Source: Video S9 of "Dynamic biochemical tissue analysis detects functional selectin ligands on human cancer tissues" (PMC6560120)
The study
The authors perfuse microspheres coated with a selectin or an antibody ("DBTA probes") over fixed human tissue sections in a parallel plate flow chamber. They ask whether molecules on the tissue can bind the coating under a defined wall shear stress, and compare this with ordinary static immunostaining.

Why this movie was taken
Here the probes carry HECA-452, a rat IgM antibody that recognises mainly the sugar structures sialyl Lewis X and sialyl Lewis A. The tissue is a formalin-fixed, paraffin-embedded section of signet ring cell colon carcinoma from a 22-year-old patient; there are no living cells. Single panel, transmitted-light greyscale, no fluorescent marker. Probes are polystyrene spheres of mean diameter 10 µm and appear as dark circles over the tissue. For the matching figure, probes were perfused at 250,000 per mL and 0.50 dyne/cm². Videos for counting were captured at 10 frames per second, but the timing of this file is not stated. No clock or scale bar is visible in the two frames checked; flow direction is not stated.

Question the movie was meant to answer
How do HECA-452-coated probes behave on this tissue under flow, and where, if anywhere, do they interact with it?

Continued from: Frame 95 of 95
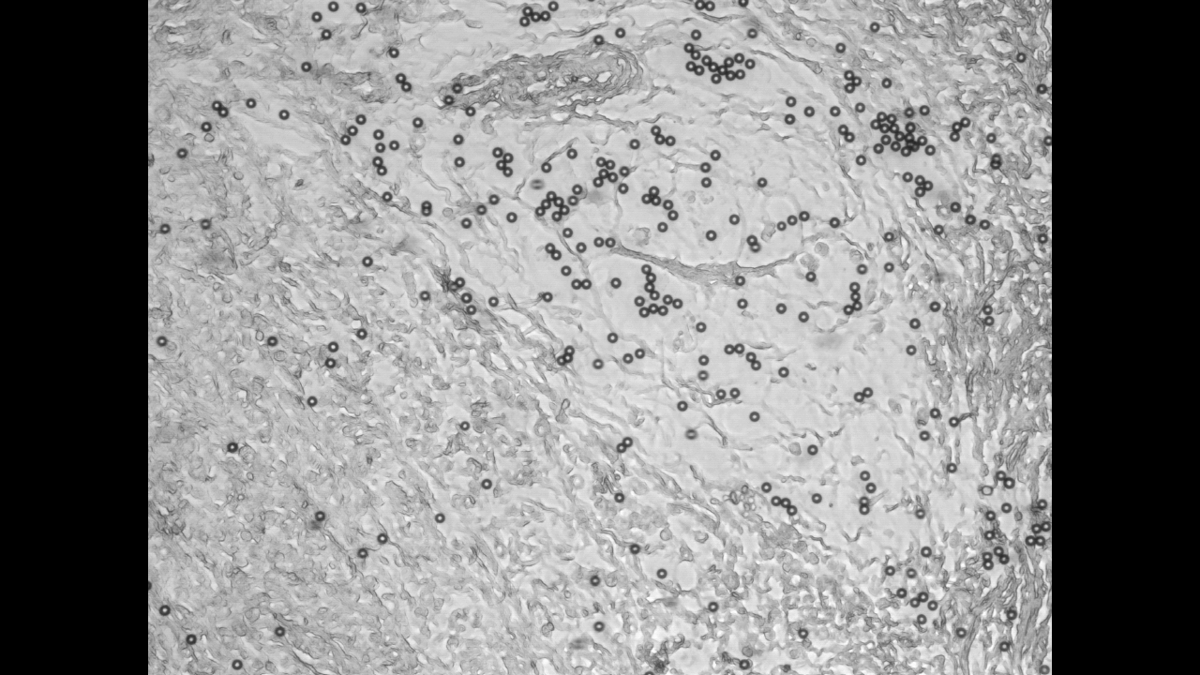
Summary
Fixed tissue sugars probably act here as ligands, and HECA-452 on the probes acts as their receptor. Flow carries each probe from the fibrous stroma across the mucin-like region to the cellular tissue. A probe stops only if bonds form quickly enough and withstand drag. Frame numbers give the only timing.

Clusters were already present at frame 1, and most persist to frame 95, especially in the mucin-like region and adjoining stroma. Probes arrest, creep by fractions of a diameter per frame, or pass, mostly at about 4 to 9 diameters per frame; few move at speeds in between. Frames 10 to 25 suggest that reaching a ligand-rich area is not enough: some probes pass over held ones without engaging. Two touching pairs, both held since frame 1, are released from the mucin border at about frames 28 to 31 and from the cellular tissue at about frames 48 to 52. Frames 64 to 95 show one creeper joining and leaving a cluster, and two old cluster members breaking away. Gains and losses balance: about 177 probes are held at the start and 176 at the end, although the number in motion falls by almost a third.

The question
HECA-452 probes arrest, creep or pass, and captured probes are densest over the mucin-like region (about 7 per 0.01 mm², against about 1 on the cellular tissue) and parts of the stroma. Delivery does not explain this: free probes are plentiful over both, and those crossing the border keep their speed on average, so their height is probably similar too. Frames 19, 46 and 76 show fluctuating grip, and frame 88 shows gradual release.

The study's companion movies show the same tissue field. Human-IgG probes leave the mucin-like region nearly bare (about 0.5 per 0.01 mm²) but hold about as many on the cellular tissue (about 1.3). Capture on the mucin-like region is therefore probably due to HECA-452, whereas the sparse cellular catch is no higher than this background. P-selectin probes hold both regions (about 6 to 7 and 4 to 5), so the cellular tissue can retain probes, but apparently through ligands that HECA-452 binds poorly. Earlier perfusion may differ between movies, fewer probes were moving in the IgG one, and human IgG is not a matched control for a rat IgM. Without an isotype control or sialidase on this section, the movie cannot prove that sialyl Lewis sugars do the holding. Most firm captures also predate frame 1, so their initial attachment was not seen.

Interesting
1. The pale matrix, not just the cells, retains probes. If it is secreted mucin, it could store selectin ligands or act as a decoy. I am confident of the retention and its contrast with human IgG, but only moderately of the region's identity; loose or swollen connective tissue could look similar unstained. Mucin and HECA-452 staining of the same section, with isotype IgM and sialidase controls, would test this.

2. A thick-walled, vessel-like structure beside the mucin holds no HECA-452 probe through the movie, while two human-IgG probes stay on it in the companion movie. Its relief therefore does not prevent retention, and it is probably poor in HECA-452 ligand. The numbers are tiny, so my confidence is low to moderate. Endothelial and smooth-muscle markers and static staining would help.

3. In the ten-member cluster, one probe shifts about 0.7 diameters before about frame 28 until it touches a neighbour, then holds its place to frame 95. Creep can thus become lasting arrest, as contacts accumulate or as the neighbour obstructs it; confidence is moderate. Another creeper stopped beside a cluster for about eight frames and then left, so short stops do not predict lasting ones. Fast tracking with stepped shear and varied antibody density would distinguish these.

